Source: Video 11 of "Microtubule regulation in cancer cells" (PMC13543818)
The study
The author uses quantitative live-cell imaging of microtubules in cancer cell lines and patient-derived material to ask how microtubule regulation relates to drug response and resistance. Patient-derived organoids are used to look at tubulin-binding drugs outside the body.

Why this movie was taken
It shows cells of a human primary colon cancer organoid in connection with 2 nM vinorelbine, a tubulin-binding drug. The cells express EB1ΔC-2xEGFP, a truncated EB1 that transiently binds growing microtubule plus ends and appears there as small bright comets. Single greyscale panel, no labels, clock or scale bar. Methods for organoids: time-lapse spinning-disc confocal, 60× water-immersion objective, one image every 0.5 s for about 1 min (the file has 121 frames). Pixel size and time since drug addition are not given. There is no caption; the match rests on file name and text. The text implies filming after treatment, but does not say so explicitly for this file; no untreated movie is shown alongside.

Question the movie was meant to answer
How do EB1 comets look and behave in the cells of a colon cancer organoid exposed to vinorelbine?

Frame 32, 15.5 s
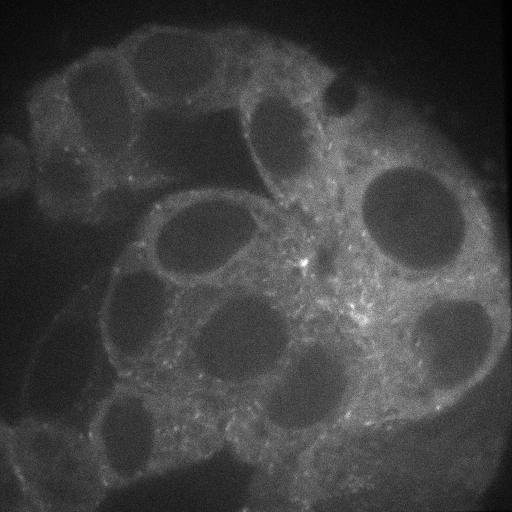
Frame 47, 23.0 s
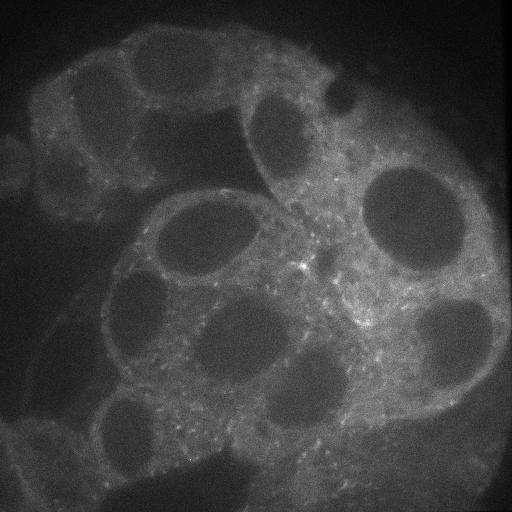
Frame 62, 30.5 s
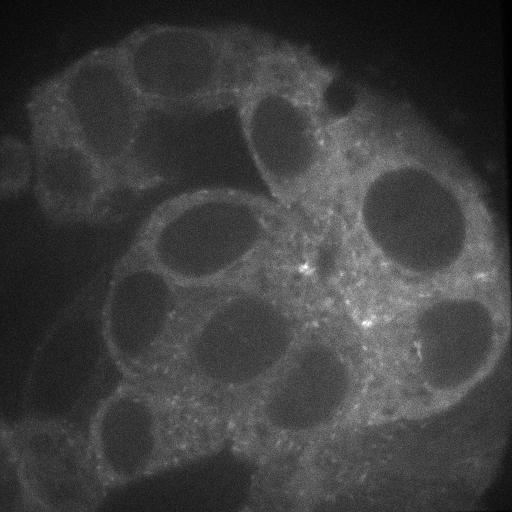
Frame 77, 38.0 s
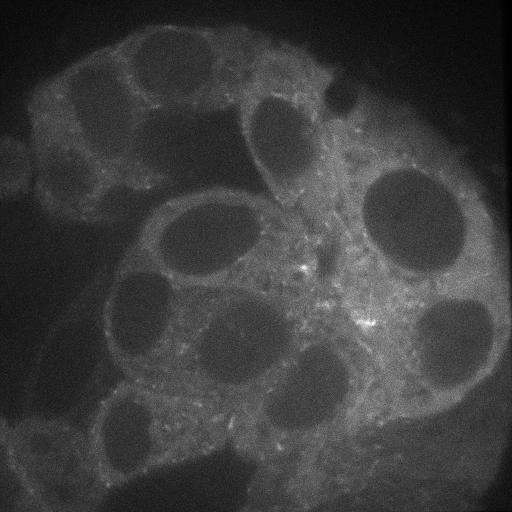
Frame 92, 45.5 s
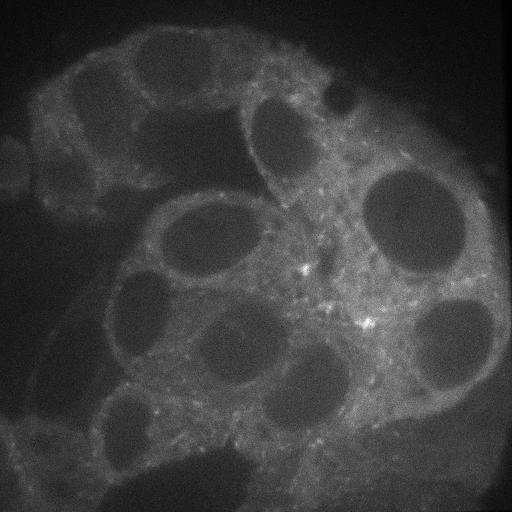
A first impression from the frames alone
Two EB1-rich sites, and the recurrent patch between them, cluster around one cell-cell interface that contains the dark gap. Seen: between about 20 and 27 s a thin dark line or brightness step runs from the wedge-shaped inner tip of the large dark space, past the small gap, toward the second EB1-rich site. The gap-side site lies on one side of this line and the second site against its other, brighter side, with the intermittent patch close by. Established: in polarising epithelia, centrosomes and non-centrosomal nucleators gather at the apical membrane or at a forming lumen. Inference: several neighbouring cells may be pointing their organising centres at one shared nascent apical surface, as in a small rosette or a post-division lumen, so drug-exposed tumour cells would retain local polarity. The notes treat the sites as separate centres and do not develop this shared geometry.

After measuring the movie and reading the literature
One clear microtubule hub beside a dark gap
In the single drug-exposed colon tumour organoid filmed, one of three bright sites is clearly a microtubule-organising centre and sits beside a small dark gap; the other two are weaker, and whether all three share one boundary between cells could not be shown.

The claim was that two EB1-rich sites and a patch gather around one cell-cell interface containing a dark gap, perhaps a shared forming apical surface.

What went against it comes first. No membrane, apical or centrosome marker, z-stack or untreated organoid exists, so the apical reading cannot be tested. Two pixel tests did not support its strong form. Outside the gap, the two pieces of the supposed interface are only about as dark as the darkest 5.5% and 8.5% of random cytoplasmic paths, and with the gap masked the route diverts elsewhere. And 61 of 300 random dark paths also pass within 19 pixels of all three sites, so their clustering on the line is not special.

What is seen, in one organoid: three persistent foci, ranked first, second and fourth in the field, around a small gap that stays stable for a minute. A dark line leaves the wedge tip throughout the movie, fades just above the gap and is patchy below. Background cytoplasm is 1.13-1.32 times brighter on B's side in four of four stretches, which favours a boundary between cells with different reporter levels. A and the patch lie on the dim side, B on the bright side.

Only one of the three sites is a firm organising centre. A sends comets outward in three of three time blocks, above every random point (also). B does so only in the last third, the patch passes the 95% level in one third, and tracking finds no direction at either. B also brightens, so focus may be changing.

The gap is brighter than true empty space or nuclei. It could be a cleft partly in the section, a lumen or a vacuole.

The author mentions only a visible loss of microtubule dynamicity in Video 11. No figures or supplements were available to open. Three other movies show mitotic or isolated cells, so repetition and drug dependence are untested.

The nearest opened paper describes apical centrosomes in gut tissue and organoids; cortical centrosome anchoring is known in 3D colorectal cancer cultures, and kidney-cell centrosomes move to the future apical site. The best reading is an ordinary inward-facing layout around a cleft, about 40%, with plain central placement close behind. What would be new is only this single live example under vinorelbine, and it remains unproven.

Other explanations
1. Centrosomes simply lie centrally in a cell cluster with nuclei at the rim, without a shared apical surface. ~30%. For: 36% of core cytoplasm is within 19 px of the path; 61/300 random paths pass all three sites. Against: A lies directly beside the gap, though this is one case.
2. Gap is an intracellular vacuole or out-of-plane fold, unrelated to a boundary. ~20%. For: not as dark as true empty space (89-92 vs 50); line weak just above it; path continuity depends on it; small vesicle-like dark spot by A. Against: 4 of 4 stretches with a brightness step.
3. Post-division pair with a shared midbody or lumen. ~5-10%; no bridge identified, division not filmed.
4. Camera, drift, saturation or compression artefact: <5%.
Separate question, compatible with any of these: B and/or patch are comet pile-ups, not centres: ~45% for at least one. For: no outward tracks, within null in two thirds for B. Against: a check centre scores above null and B's last third above null.
Drug-induced clustering: untestable, no untreated organoid.

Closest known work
Nearest opened: PMC5755565 (passages): in gut tissue and organoids centrosomes move to the apex and apical non-centrosomal centres form; ninein at apical centrosomes in colon crypt. Same: tissue type and apical logic. Differs: fixed, normal tissue with markers, no drug. What is left as new: only one live, unmarked example in a vinorelbine-exposed tumour organoid.
PMC5873423 (passages): interphase centrosome anchoring at a cortical ezrin/NHERF1 site in 3D Caco-2 colorectal cancer cultures. Same: colorectal cancer, centrosome at cortex. Differs: markers and perturbation, no vinca drug in the passages read.
PMC13553070 (passages): MDCK doublet centrosomes migrate to the future apical site between daughters. Differs: dog kidney cells, followed from division.
PMC6891270 (passages): colorectal cancer organoids with a microtubule drug and tubulin stain; no centrosome geometry in passages read.
PMC10849215 (passages): centrosome loss in colorectal organoids; no apical positioning found.
PMC5668257 (abstract only): EB1 at spindle poles and lumen formation in 3D culture.

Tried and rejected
Comet crossing of the traced interface: 4 of 38 nearby tracks vs 0-8 for shifted curves; uninformative. Area-based chance estimate (15% of cytoplasm, 36% of core within 19 px) gives ~0.3% or ~5% for three of three, but the path was drawn after seeing the sites; the random-path test gives 20% and replaces it. That null includes paths drawn through the gap, so it too is imperfect. Fixed perpendicular profile drifts 5-8 px off the true line below the gap. Sector flow at B inconsistent between thirds. Cell ownership of the patch: unresolved.

